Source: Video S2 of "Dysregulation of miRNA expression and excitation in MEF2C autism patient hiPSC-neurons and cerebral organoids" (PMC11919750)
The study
The authors use human iPSC lines carrying mutations in the transcription factor gene MEF2C, which cause MEF2C haploinsufficiency syndrome (MHS), a severe form of autism/intellectual disability. They grow them into cerebrocortical neurons in 2D culture and into cerebral organoids, and compare their development and electrical activity with control lines.

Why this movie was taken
It is the MHS example of spontaneous calcium imaging in 2D cultures containing neurons and astrocytes; a companion movie shows a control culture. No drug is mentioned for this movie, and which MHS line is shown is not stated. Cells are loaded with Fluo-4, a dye that gets brighter when intracellular calcium rises. Single field, shown in false colour (no colour key is given; apparently dark blue for low and orange to yellow for high signal). 40X oil objective; acquisition is given as 33 frames per second, but the movie was re-timed for playback and about half its frames appear to be repeats, so real time per frame is uncertain. No clock is printed. Scale bar 10 µm.

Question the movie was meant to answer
What spontaneous calcium activity, if any, do the cells in this MHS culture show, and how is it distributed across cells and over time?

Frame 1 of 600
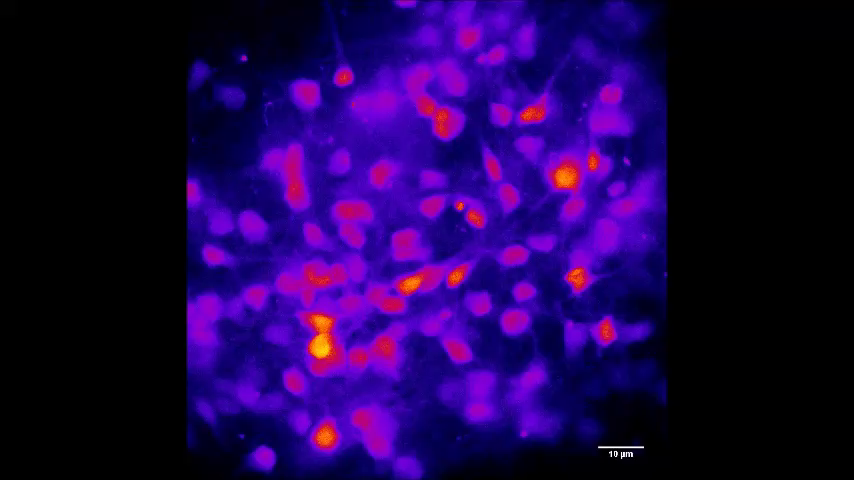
These human cerebrocortical neurons, growing among astrocytes, carry one impaired copy of MEF2C, a transcription factor that is itself regulated by calcium signalling and helps control neuronal differentiation, survival and synapse number. In neurons generally, action potentials open voltage-gated calcium channels and glutamate can admit more calcium through NMDA receptors, so the soma's calcium jumps within tens of milliseconds and is then cleared by pumps and exchangers over a second or so. Astrocytes usually signal more slowly, largely by releasing calcium from the endoplasmic reticulum. With no drug mentioned, the recording asks whether these cells fire on their own, and whether they do so singly or together through synaptic connections.

At this instant the culture is a crowded, layered network of dye-loaded somata. Several cells are compact or tapered and extend a thin process, which suggests neurons, but without a cell-type marker neurons and astrocytes cannot be separated securely. Fluo-4 is strong in a scattered minority of somata, including a close pair, and moderate or weak in most others. Those bright cells may be caught in a calcium rise, but Fluo-4 is a single-wavelength dye, so heavier loading, a thicker soma or chronically high calcium in a stressed cell would look the same. Only changes over time can show activity.

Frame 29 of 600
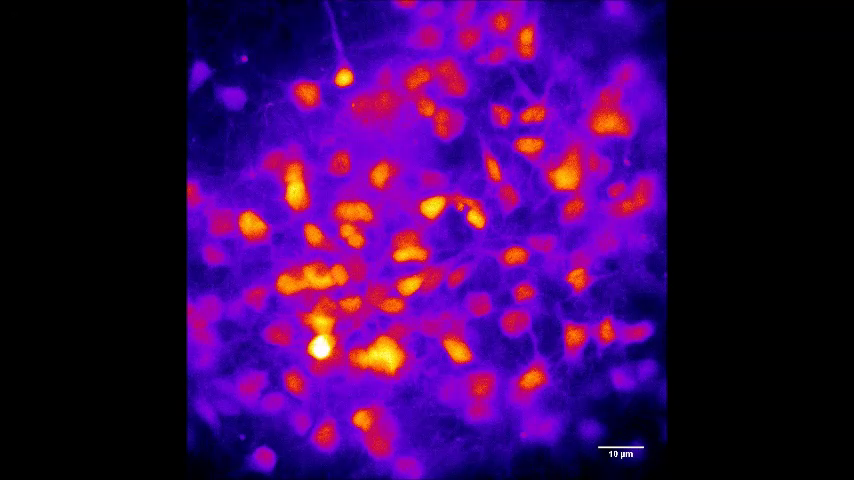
The neurons are firing together: twice in this interval, calcium jumps in most somata across the field and then falls. The first rise is complete within about five frames, Fluo-4 fades over the next ten or so, and a second synchronous rise has arrived by now. Fast entry and slower clearance fit bursts of action potentials opening calcium channels. The haze between somata brightens too, probably from active neurites plus out-of-focus cells.

Participation is uneven. One soma of a stacked pair stays high between bursts, a cluster in the lower part of the field responds more strongly the second time, and a few cells barely change or even dim, including a bright soma near the bottom. This argues against lamp flicker or refocusing. No spreading wave is resolved, so recurrent glutamatergic synapses probably recruit the cells, with synaptic depression or potassium currents ending each burst; slow astrocyte waves fit less well. The opening frame therefore caught a relatively quiet moment.

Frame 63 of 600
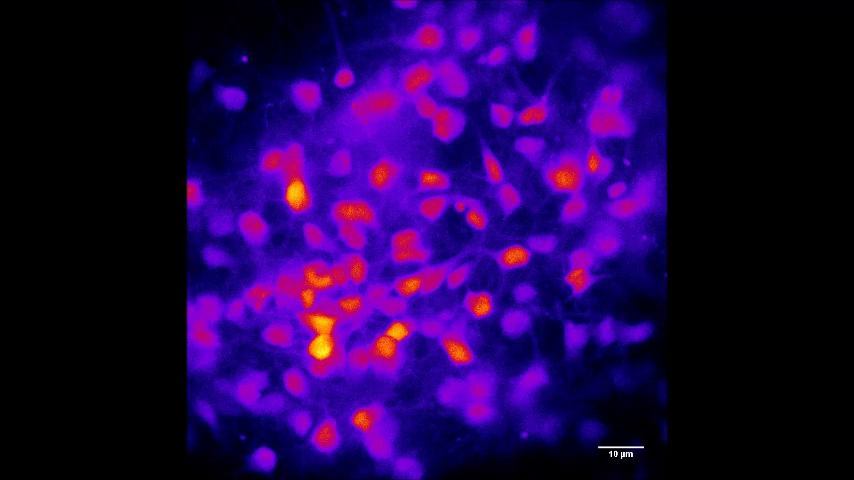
The neurons clear calcium after the second burst, then fire a third one together. Fluo-4 is low in most somata by frame 39, jumps across the field between frames 42 and 45, and decays over about 15 frames, with no fourth burst yet. This repeated fast rise and slow fall strengthens the case for a recurrently connected network.

The participants change from burst to burst. A soma beside the multipolar cell at the right responds strongly now but was faint last time, while a process-bearing soma lower down does the reverse. Two neighbours in a short row of three brighten by frame 42, just before the rest. They may be early recruits, but one burst cannot show that they trigger it.

Other cells act off the shared beat: one near the centre brightens between bursts, and another rises around frame 57 as its neighbours fall, then stays high. Private firing or release from internal stores, possibly in astrocytes, could explain these.

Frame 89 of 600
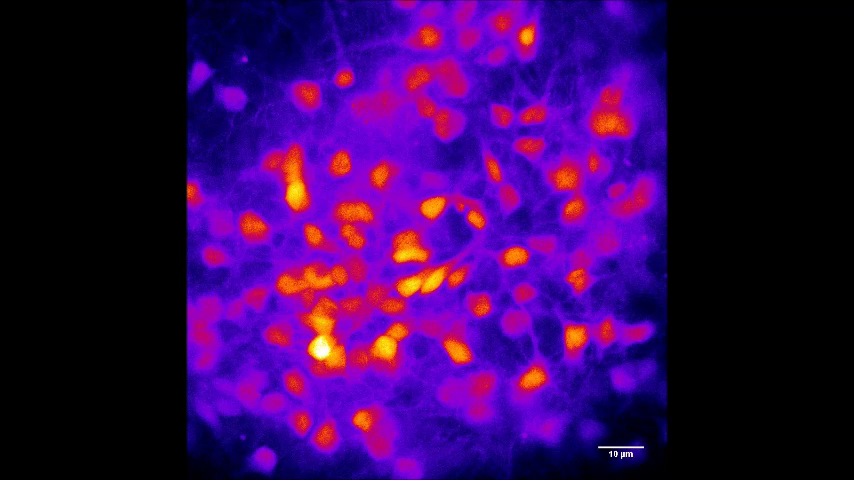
The neurons fire two more shared bursts, and Fluo-4 rises across most somata by frame 67 and again by frame 89. Both rises take no more than four frames; after the first, most cells have cleared much of their calcium by frames 76 to 80. The last three bursts are roughly 22 frames apart, so the network seems to fire and recover at a fairly steady pace, probably limited by synaptic recovery and slow potassium currents.

Membership still varies. The soma beside the multipolar cell fires strongly in the fourth burst but hardly in the fifth, suggesting that its synaptic drive or excitability sits near threshold. One flattened soma in the upper right barely moves when its neighbours peak near frame 66, then jumps at 68 to 69, so it may be recruited late. A lower cluster rises again around frame 72 as the rest of the field clears calcium, which fits prolonged or repeated firing better than weak extrusion alone.

Between bursts, a soma in the central row rises by frame 80 and stays high, with an adjacent curved process brightening. That suggests local neuronal firing, but does not show that it starts the fifth burst.

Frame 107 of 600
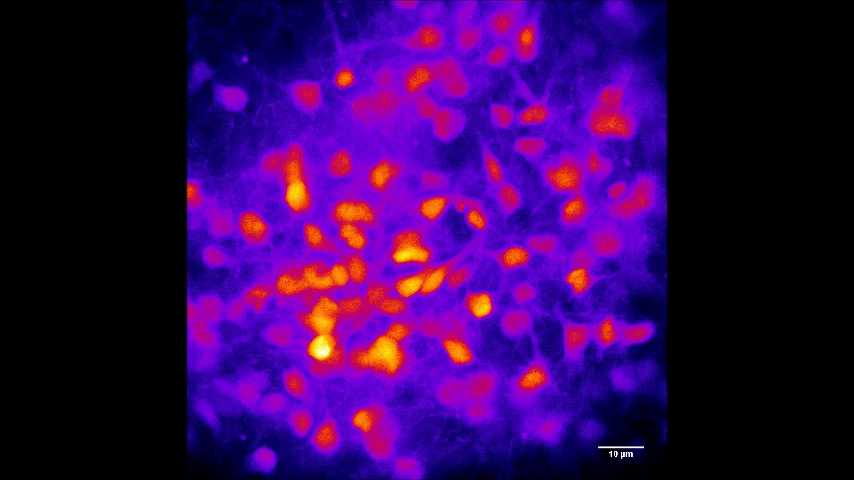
The neurons recover from the fifth burst and fire a sixth together. Fluo-4 falls in most somata through frame 104, then rises across the field and in the neurite haze by frame 107. This burst comes about 19 frames after the last, a little sooner than the earlier 22, so recovery sets only a loose rhythm.

One compact soma to the right of the central row rises between frames 98 and 104, while most neighbours are still low, and stays high through the burst. It may be an excitable neuron firing early, but a single lead does not make it a pacemaker. In the row of three, the middle cell is up from about frame 103, before the field, whereas the end cell that fired strongly in the fifth burst has only begun to rise at 107. That cell may still be recovering from its last burst, or its synaptic drive may arrive later this time.

A soma in the lower cluster brightens around frame 95, as the others clear calcium, and stays high: more off-beat activity, whose source, neuronal firing or store release, remains unresolved.

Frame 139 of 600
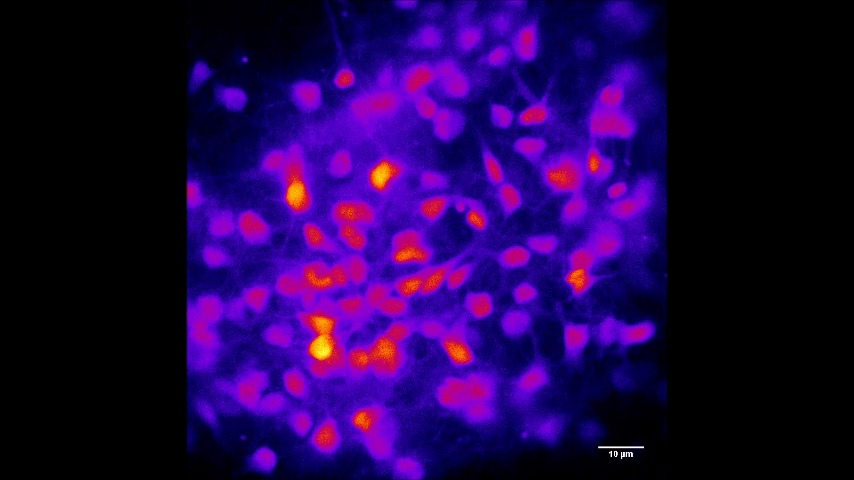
The neurons clear the sixth burst's calcium by about frame 121, then fire a seventh together: Fluo-4 starts rising by frame 124, peaks near 126 and decays through 139. This comes about 19 frames after the last, so the loose rhythm persists. The sixth and seventh bursts are similar in size, but both are smaller than the first few. The calcium rise in a typical soma is now about half its size in the first burst, and the haze rises about a third less, although Fluo-4 returns to much the same level between bursts. Fewer spikes per cell could explain this; bleaching alone should also lower the resting level.

Recruitment also shifts. The soma beside the multipolar cell, nearly silent in the sixth burst, fires strongly now, and a lower cluster right of centre responds somewhat more. The process-bearing soma and the middle cell of the row of three respond much less, which fits cells near threshold receiving variable synaptic drive.

As neighbours recover, one soma left of centre brightens sharply by frame 136, and a small cell at the right, already up after the burst, climbs further to about 133 and stays high. These are probably private spike trains, though calcium release from stores remains possible.

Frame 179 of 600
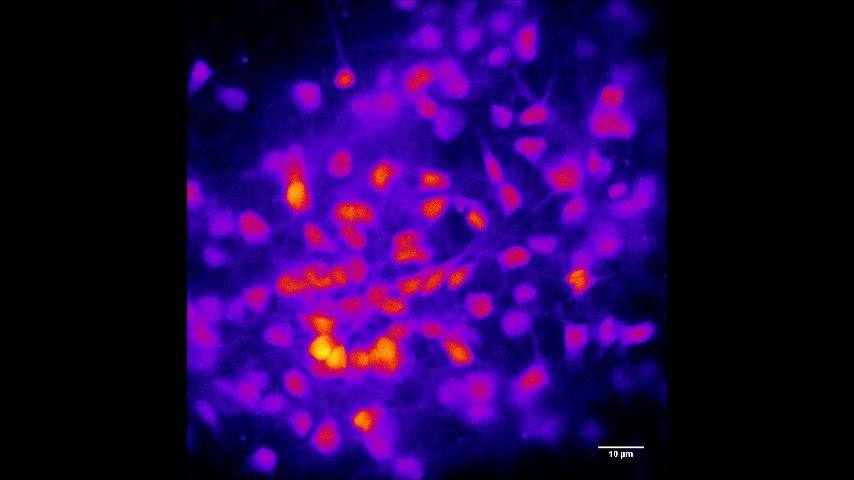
The neurons keep the shared rhythm through an eighth and a ninth burst. The eighth sweeps the field at about frame 147, and Fluo-4 then falls through 164. The ninth rises sharply between frames 167 and 170, brightening somata and neurite haze together, then decays through 179. From the seventh peak near 126, two bursts in about 43 frames fit the earlier spacing of roughly 20. Most cells still take part in the ninth, but the rise in a typical soma is a little under half that of the first burst.

A soma touching the brightest lower-left cell rises by frame 167, just before the field, and stays high. It may be an early recruit, but one lead does not show that it drives the burst. A tapered cell at the upper-left edge, quiet at 155, peaks only around 173, while a soma above the central curved process starts to climb with the burst and keeps brightening to 176 as its neighbours recover. Delayed synaptic drive or private firing could explain both. The left-of-centre soma that fired alone at 136 has cleared much of its calcium by 155 and fires on its own again at about 162, showing repeated transients rather than sustained overload.

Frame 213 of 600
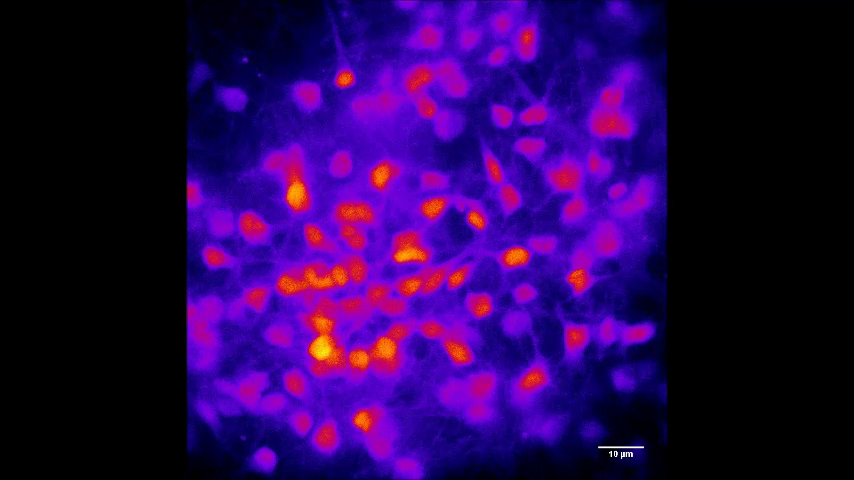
The neurons complete a tenth shared burst and an eleventh, keeping the pace near 20 frames. Fluo-4 rises in somata and neurite haze from frame 189, falls through 207, then jumps again across much of the field by 210. The haze, especially in the upper left, brightens slightly less in the eleventh, so fewer neurites or out-of-focus cells probably take part, or each fires less.

One small soma near the left edge is late both times: in the tenth burst it takes until 191 to peak, and in the eleventh it rises only modestly with its neighbours and makes its main climb at 212 to 214. This may reflect weak or indirect synaptic input, though the differing delays could also mean added private firing. A blurred soma beside the upper-left stacked pair begins to rise a few frames before the tenth burst and joins it strongly, but barely joins the eleventh, while a soma right of centre favours the eleventh.

The early riser touching the brightest lower-left cell has cleared much of its calcium by 189 and does not rise comparably in either burst, which weakens the idea that it regularly leads the network.

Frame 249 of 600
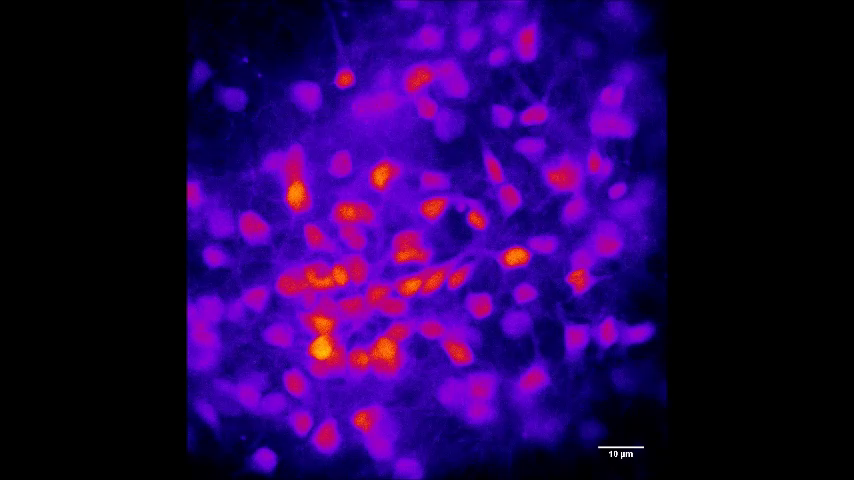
The neurons fire a twelfth shared burst about 19 frames after the eleventh and, at the very end of the interval, start a thirteenth. Fluo-4 rises across most somata and the neurite haze by frame 228, then falls through 248. At 249 the haze and many somata take their first step up, about 22 frames after the twelfth, when the rhythm predicts a burst. A small soma in the left-hand row has been climbing since about 246, a few frames ahead, and may be an early recruit.

The blurred soma beside the upper-left stacked pair is already high at 225, ahead of most cells, and fades by 234. Having barely joined the eleventh burst, it is not a consistent leader; which cells fire first probably depends on recent activity and synaptic input. The soma beside the multipolar cell is another early one, jumping near frame 218, almost ten frames before the field. The small left-edge soma now rises modestly with its neighbours, weakening my earlier suggestion of a consistent delay.

As the network recovers, a soma right of centre brightens by 237 and stays high, and a small cell at the lower right rises around 236. These off-beat signals again suggest private firing or store release.

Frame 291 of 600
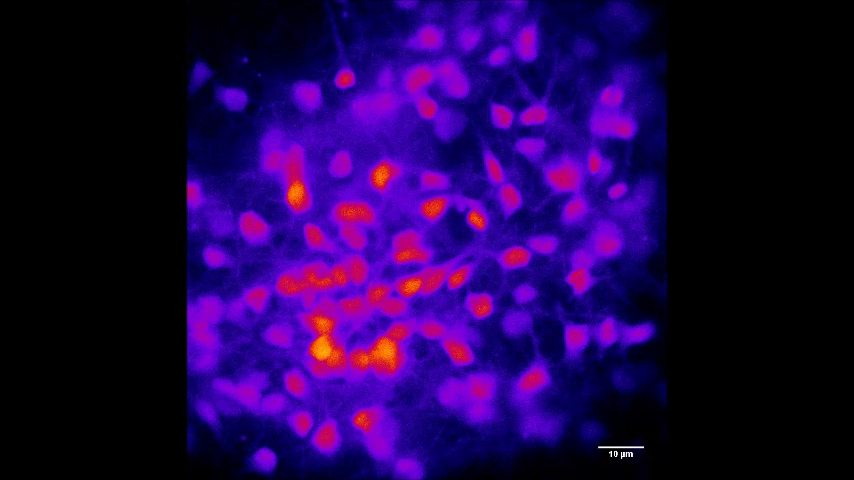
The neurons complete the thirteenth shared burst and fire a fourteenth on the usual beat. Fluo-4 sweeps up through somata and neurite haze by frames 250 to 252, fades until about 270, jumps again by 273, then falls through 288. The two bursts are about 22 frames apart, so the network skips no beat. The right-hand end cell of the central row fires especially strongly in the thirteenth and hardly in the fourteenth.

Two cells carry calcium between the bursts. One right of centre climbs during the thirteenth burst and stays high from about 256 through the fourteenth, clearing only after 282; one above the central row brightens at about 260 and is still high at 270. Prolonged private firing that overlaps the fourteenth burst is the simplest reading, and neither cell need have triggered it. The soma right of centre that was high at 249 has cleared by 267, so its signal was also a transient.

The blurred soma beside the upper-left stacked pair peaks around 256, after its neighbours, is fading by 267, and starts to rise again near 290, while most cells are quiet. Early in some cycles and late in others, it seems to keep its own schedule, though out-of-focus overlap may merge two cells here.

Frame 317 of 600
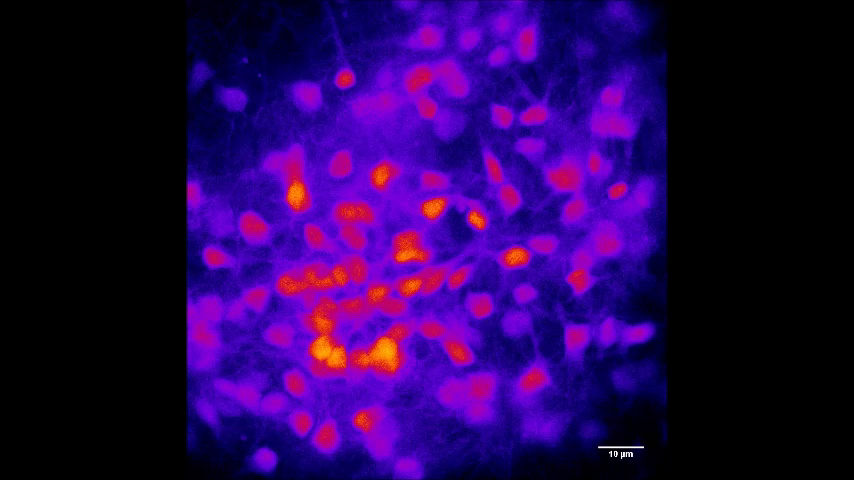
The neurons keep their shared rhythm with two more bursts. Fluo-4 jumps in most somata and in the neurite haze at about frame 292, fades through 313, then rises again by 317. The intervals, counted from the burst at 272, are about 20 and 25 frames, so individual cycles vary by several frames around the usual pace. The rise in a typical soma is now below a third of its size in the first burst, though the resting signal is little changed.

The blurred soma beside the upper-left stacked pair starts to rise near 290, just before the field, stays high in the first burst, fades by 304 and is nearly silent in the second. It can be recruited early, but the network does not need it to fire. The soma touching the brightest lower-left cell responds both times, while a cell near the top favours the first burst and a small one at the right the second.

A small left-edge soma makes little response at 292 and brightens only by 299, again fitting late or indirect synaptic drive on some bursts, or private firing. At 317 fine upper-left processes stand out, so calcium probably rises in neurites too.

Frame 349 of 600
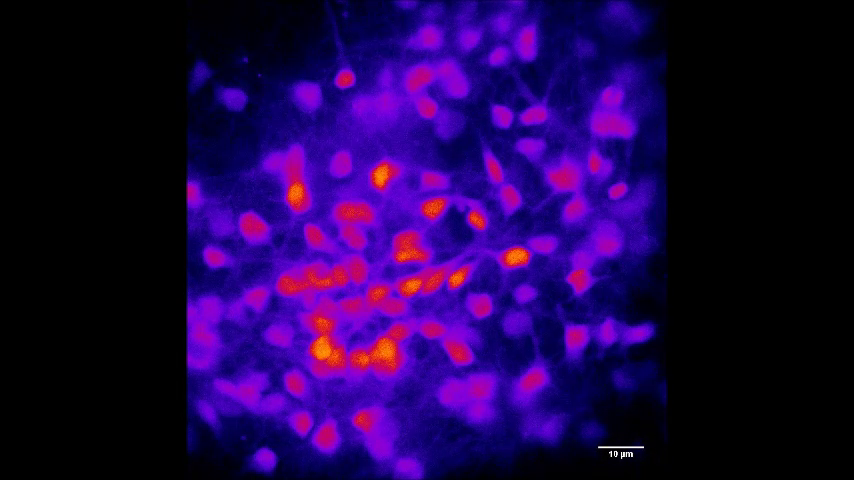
The network recovers from the burst at 317 and fires again together about 20 frames later. Fluo-4 falls in most somata through 334, jumps in somata and neurite haze by 337, and is decaying again by 343, with no further burst by 349. The soma touching the brightest lower-left cell, strong at 317, barely joins this time, so membership still varies around a stable rhythm.

The blurred patch beside the upper-left stacked pair brightens at 328, about nine frames before the burst, stays raised and adds a small further step with the others at 337 before fading. With its variable leads at 225 and 291, this looks more like an out-of-focus neuron firing partly on its own schedule than a regular early recruit.

A small left-hand soma makes only a modest rise in the shared burst and brightens more at 346, suggesting delayed input or private firing. A bright soma above and left of centre also climbs by 346 as neighbours clear calcium, probably through private firing, though store release remains possible.

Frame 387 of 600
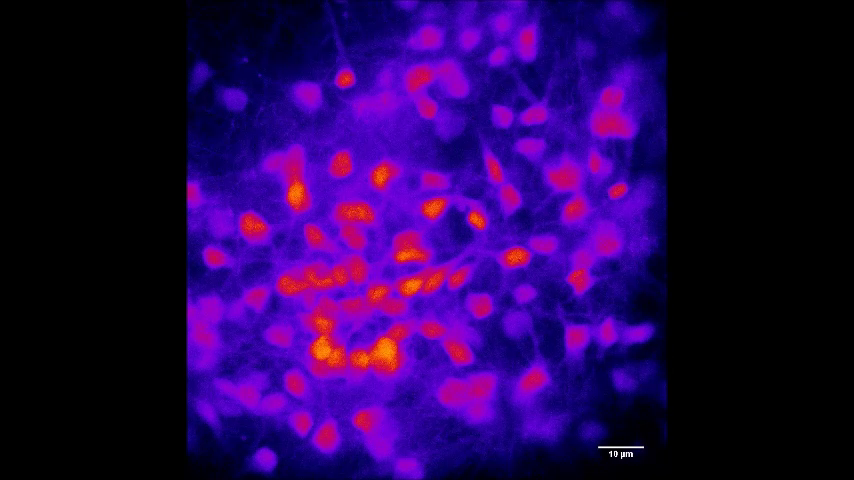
The neurons fire two more shared bursts, holding the usual rhythm. The first lifts Fluo-4 in most somata and in the neurite haze at frames 362 to 363. Most cells then clear calcium through about 378 to 381, and the second burst lifts somata and haze together by 384. From the burst at 337, the waits are about 25 and 22 frames, slightly above 20.

Two somata lag a little in both bursts: the isolated one to the right of the upper-left stacked pair and a larger one below and left of that pair. Each brightens further from 363 to 366, and again from 384 to 387. The repeat fits weak or indirect synaptic input, or a slower build-up of spikes.

The blurred patch beside the stacked pair is strong in the first burst and weak in the second, again unreliable. The soma above and left of centre, climbing at 349, has dimmed by 363 while most neighbours are high, so that rise was a separate transient.

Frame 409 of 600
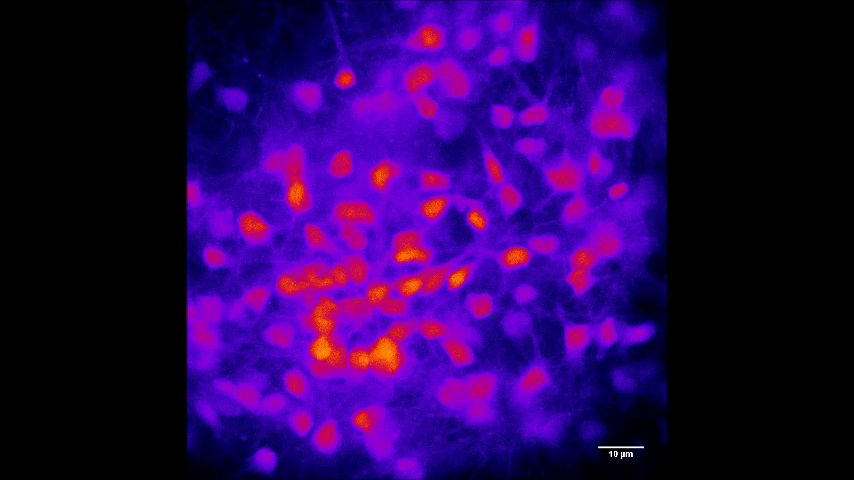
The neurons recover from the burst at 384 and fire again together about 22 to 23 frames later. Fluo-4 fades in most somata and in the neurite haze through 405, then rises in both between 406 and 407. This wait is close to the recent ones, so recovery varies only modestly from cycle to cycle.

The right-hand end cell of the central row brightens by 402, while most neighbours are still clearing calcium, and stays high into the burst. The soma beside the multipolar cell also starts up a frame or two before the field. Both are probably spiking before the network is recruited, but their calcium rises alone cannot show that they start the burst.

Membership shifts again. The soma beside the multipolar cell, a cell at the top and one above the brightest lower-left cell respond much more strongly than at 387. The soma touching that bright cell, and a small compact soma at the right, do the reverse. Such alternation fits near-threshold cells with variable synaptic input or incomplete recovery.

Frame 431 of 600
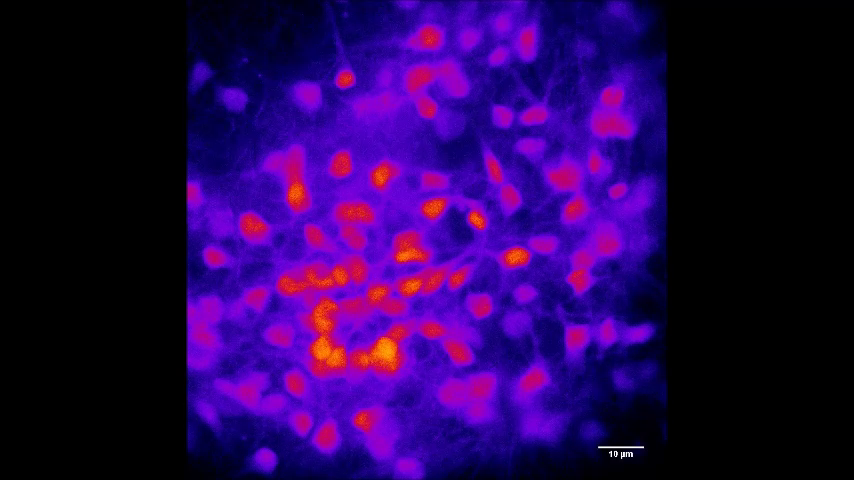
The neurons clear the calcium from the burst at 406, then fire together again about 22 frames later, keeping the pace of the last cycles. Fluo-4 falls in most somata and in the neurite haze through about 424, then rises across the field at 427 to 428 and is just past its peak by 431. The haze rises almost as much as in the previous burst, so a similar number of neurites probably take part.

The soma touching the brightest lower-left cell again behaves separately: it brightens around 416 to 420, as most neighbours recover, and remains high into the new burst. It probably has its own spike train, though store release remains possible.

The soma beside the multipolar cell and the right-hand end cell of the central row, both strong at 409, now respond much less. The end cell also shows no early rise this time, which argues against it being a regular leader. Another soma on the right responds more strongly now, so the network can keep its rhythm while its participants change.

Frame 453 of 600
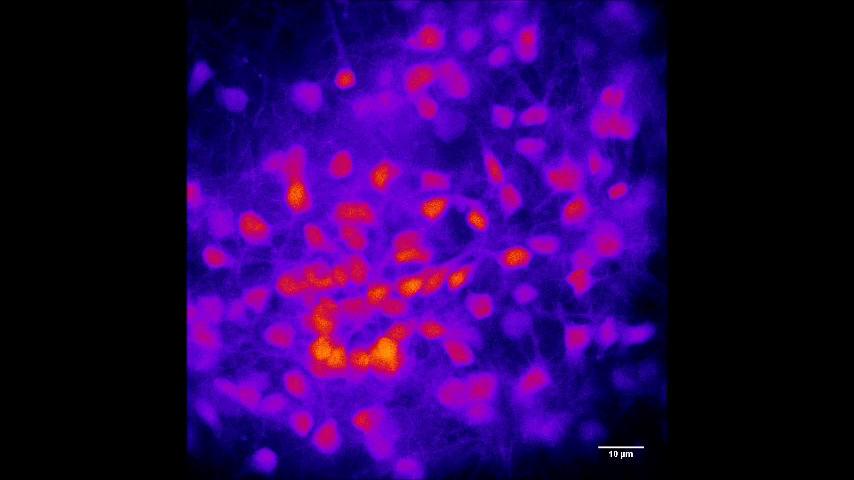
The neurons recover from the burst at 428 and fire together again about 25 frames later, a slightly longer wait than the last. Fluo-4 fades in most somata and in the neurite haze through about 442, stays low through 449, then rises across the field by 453. Fine upper-left processes stand out again, as at 317, which fits calcium entering neurites as well as somata.

The right-hand end cell of the central row brightens from about 442, while its neighbours are quiet, and steps up again in the new burst. It also rose early before 406 but not before 428, so it is probably an excitable cell that sometimes spikes ahead of the network, not one the network needs.

The small compact soma at the right stays low through 449 and joins more strongly than at 431. The upper cell of the column above the lower-left cluster, whose calcium was still raised by off-beat activity when the last burst came, now starts from a lower level and makes a clearer jump, so recruitment and starting level both shift between cycles.

